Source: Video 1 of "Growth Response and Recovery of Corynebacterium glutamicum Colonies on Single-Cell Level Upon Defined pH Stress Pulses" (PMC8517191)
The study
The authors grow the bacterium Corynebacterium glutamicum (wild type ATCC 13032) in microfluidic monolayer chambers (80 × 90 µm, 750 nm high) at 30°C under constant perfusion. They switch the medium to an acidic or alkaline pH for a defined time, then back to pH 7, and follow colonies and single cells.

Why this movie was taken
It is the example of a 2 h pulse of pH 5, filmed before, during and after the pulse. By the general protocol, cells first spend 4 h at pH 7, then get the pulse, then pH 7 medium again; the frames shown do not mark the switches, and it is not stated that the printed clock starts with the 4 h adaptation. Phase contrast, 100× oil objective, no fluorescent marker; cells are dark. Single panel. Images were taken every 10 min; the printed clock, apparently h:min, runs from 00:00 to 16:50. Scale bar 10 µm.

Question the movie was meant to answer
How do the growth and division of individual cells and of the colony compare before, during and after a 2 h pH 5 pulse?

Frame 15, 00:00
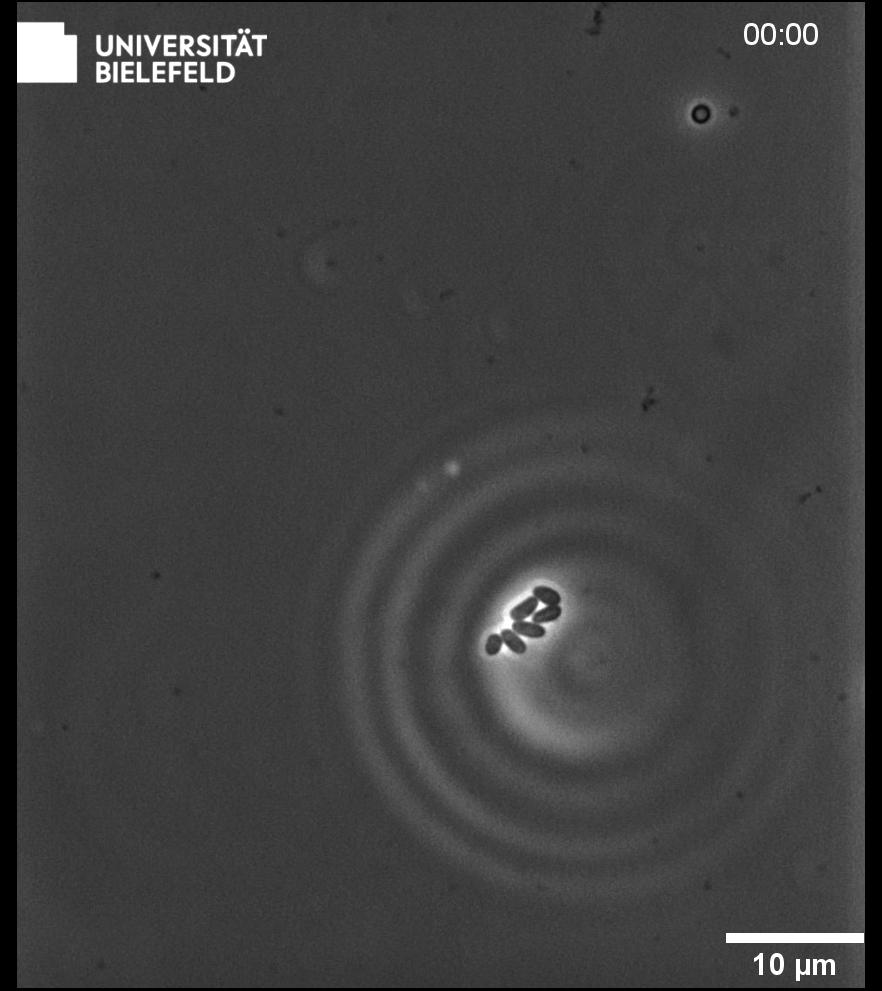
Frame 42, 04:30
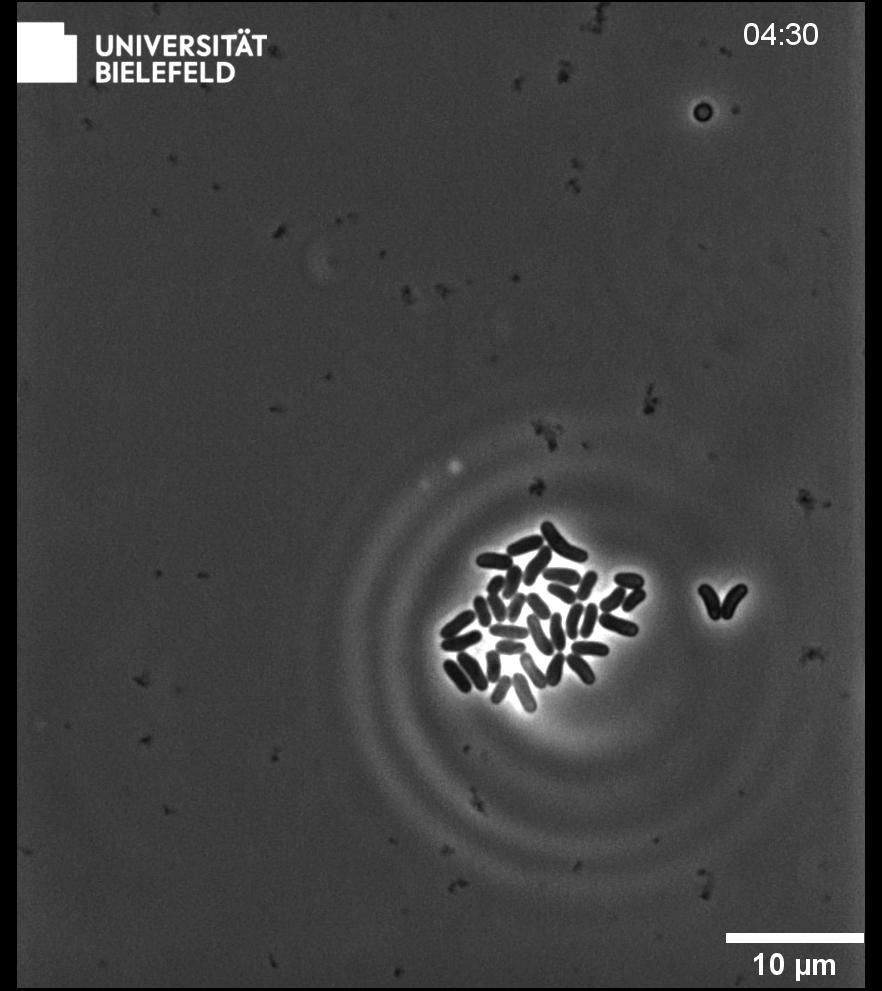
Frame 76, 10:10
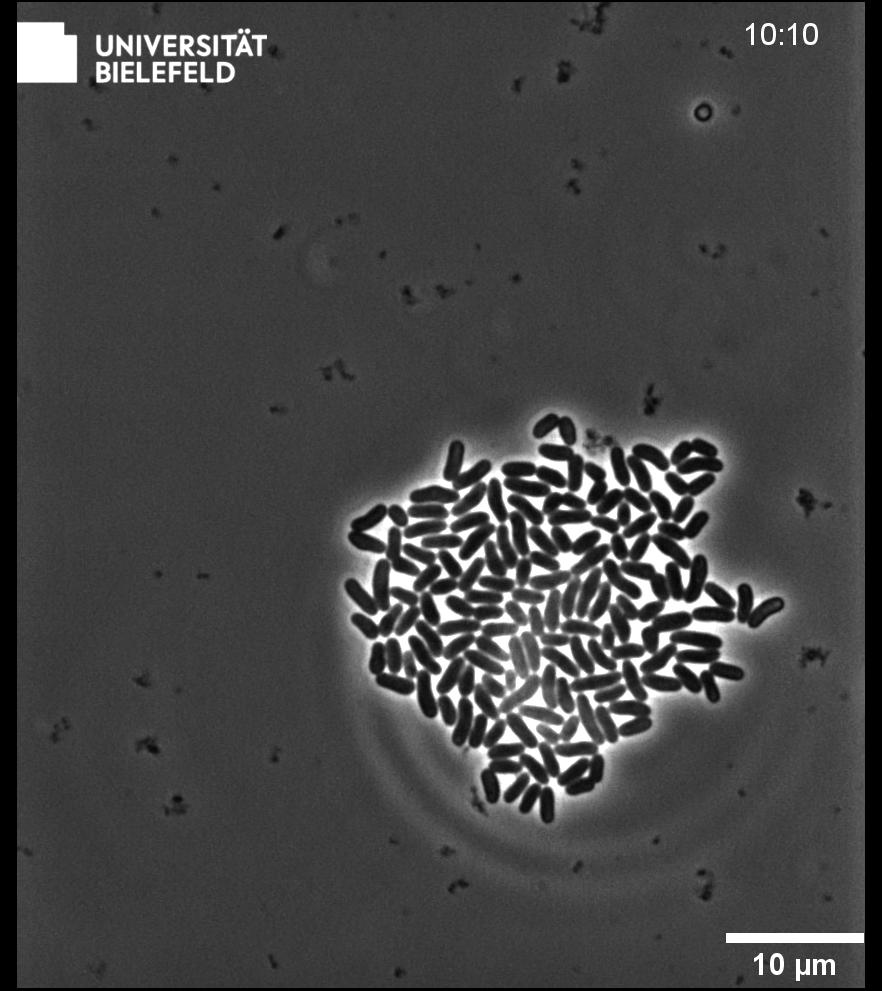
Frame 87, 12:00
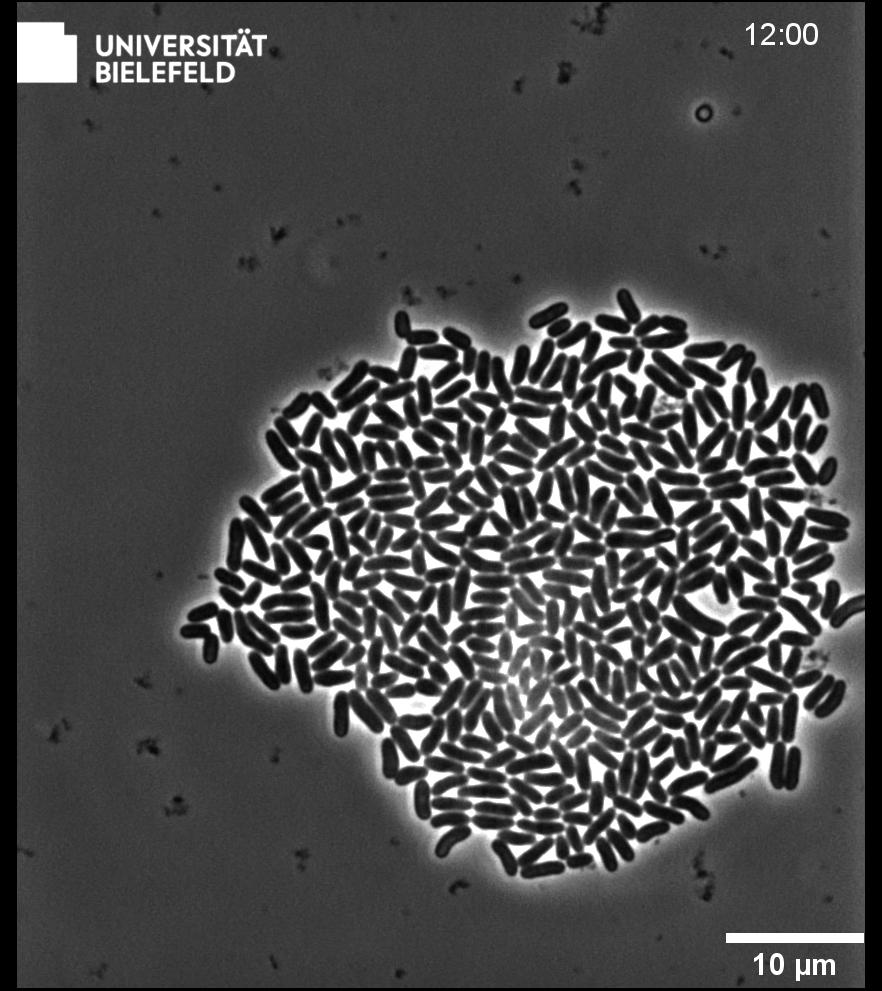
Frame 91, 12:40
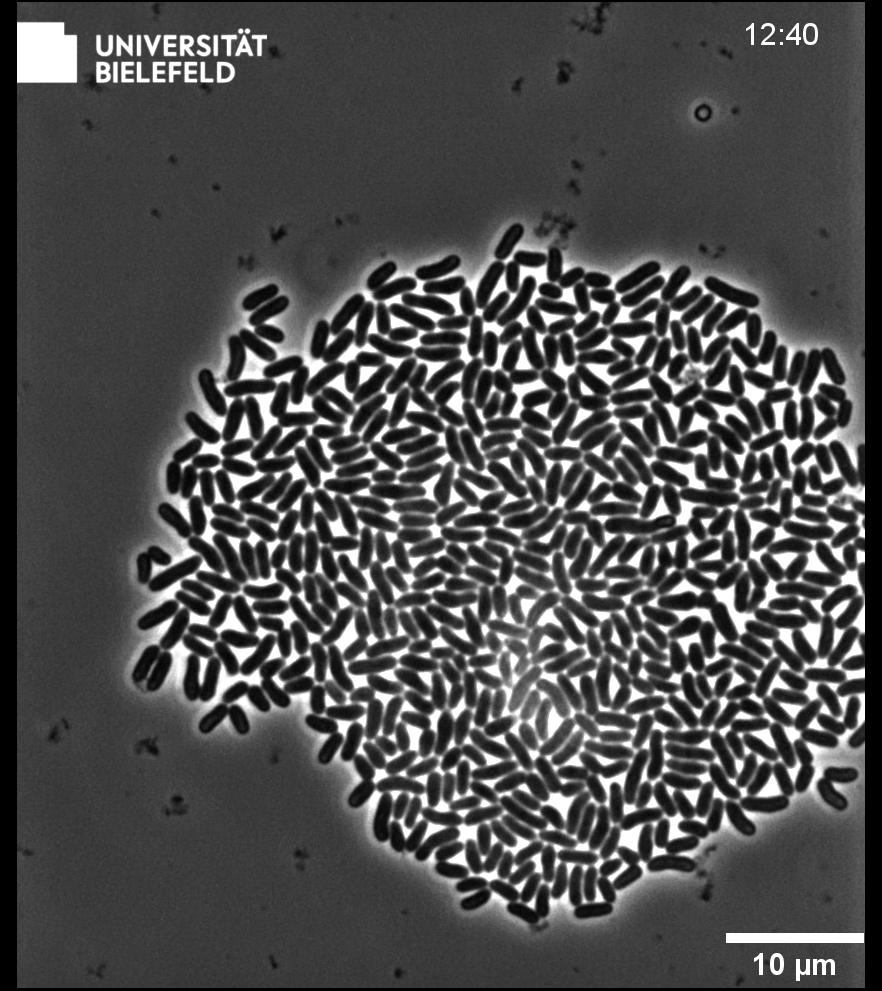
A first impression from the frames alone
A kinked, division-length rod seems held just before snapping by the acid and is the first to divide on release. Seen: the rod is about 3.6 µm long and bent at 04:10, looks unchanged at 04:40, 05:10 and 05:40, and is a V-shaped pair at 06:10. This is far faster than the colony's return to full pace (about 08:00), and no long new elongation precedes it. Yet another rod still separated at 04:20 to 04:30. Inference: acid may block a step between constriction or septum building and envelope tearing. Cells past that step finish, and cells before it are held and released when pH returns. Falling turgor or low internal pH limiting the cell-separation hydrolases are possible causes. It is a single cell, so coincidence is possible.

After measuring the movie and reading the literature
Acid-stalled rod snaps soon after acid is removed
In one colony, 1 of 34 followed bacteria, the longest, stayed the same length through about two hours of acid and split in two within about 20 minutes of the acid ending, 40 minutes before the next; what held it is not shown.

The tests that would prove a held division are missing or went against it. There is no septum label; the one optical sign of a septum failed its only positive control; and length at release does not significantly predict division time among the other cells (p=0.10). What follows is a confirmed event with a tentative reading.

In this movie a colony of Corynebacterium glutamicum meets pH 5 for two hours. Fig. 5A shows the same colony, and matching its divisions to the frames dates the pulse to about 03:50 to 05:50.

One of 34 followed cells behaves as the first reader said. A bent rod lengthened from 3.0 to 4.0 µm between 03:30 and 04:00, then held at 3.9 to 4.0 µm until 06:00. At 06:10 it was a V-shaped pair. The next cell split at 06:50 and three more by 07:00. Its daughters divided 80 min later.

The kink is not a half-finished snap: the bend was the same when the rod was 3.0 µm long and growing. A midcell brightness step larger than in 19 of 20 other cells was present before and through the pulse, but a cell that did divide lacks it.

The simplest reading is a cell caught at the end of a normal cycle that finished when growth restarted (about 55%). It was longer than A.3 at its division (3.64 µm) and than the cell that split in acid (3.47 µm). C. glutamicum parts by a fast mechanical snap after septation, so little further growth may be needed. A specific acid block on tearing is untested, and one cell separated 30 to 40 min into the pulse. Coincidence remains a real rival.

In the 6 h pH 5 movie one waisted cell waited through the sampled arrest and split as growth resumed. Two other long cells there did not split on release, and the colony was not counted. In the parts of the pH 10 movie examined, no split was seen until about 90 min after the pulse.

The paper states that some pH 5 cells divide directly after the pulse and pictures this rod without colouring it; it proposes pre-adaptation or chance. What is left as new is the suggestion that stage in the cycle at the switch could explain some of these divisions. Fig. 3 and the supplementary figure images were not seen. A septum label and one-minute imaging at both switches would decide it.

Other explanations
(a) Acid specifically blocks the final wall-tearing step through turgor or hydrolases (about 10%). For: 2 held cells in 2 movies. Against: 1 cell separated in acid, and all visible growth stopped together, so no specific block is needed. Mechanism untested. (b) Coincidence or a fast-recovering, 'pre-adapted' cell as the paper proposes (about 28%). For: 1 of 34, picked after the fact; length correlation not significant without it; long cells in Video 2 did not split at once. Against: A.3, the paper's example, took 1 h of elongation, while the rod showed none up to 06:00. (c) An already divided pair pushed apart by flow or neighbours (about 7%): not excluded at 10-min intervals; against it, the rod did not part at the switch into acid. (d) Artefact: rejected; frames differ, frame shifts are about 4 px or less, and both daughters grow and divide.

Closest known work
Nearest opened: PMC8517191 (source; read to 48,000 of 53,419 characters): same event in Fig. 5A and same class of cells; differs in proposing pre-adaptation, with no mention of cycle stage in what I read. PMC4999543 (opened at matching passages): C. glutamicum daughters V-snap in about 10 ms after septation, mechanically driven; no acid pulse or held cell in those passages. Abstract openings only: PMC7117782 (pH changes the length at which bacteria divide); PMC3585148, PMC12977500, PMC12262826 (RipA and SteAB in cell separation). Left as new: only the suggestion that stage at the switch explains some immediate post-acid divisions. Nothing matching was found in 5 searches, which is a short search.

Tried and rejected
Kink as a sign of stalled snapping: rejected, bend 25 to 27 degrees from frame 36 on. Length as predictor of division time: not significant without the rod. Midcell step as septum marker: failed its one positive control, and a long Video 2 rod with a faint midcell mark did not split after release. A check rod masks cut off part of the cell and were discarded. The Video 2 outline merged neighbours and gave no usable length.

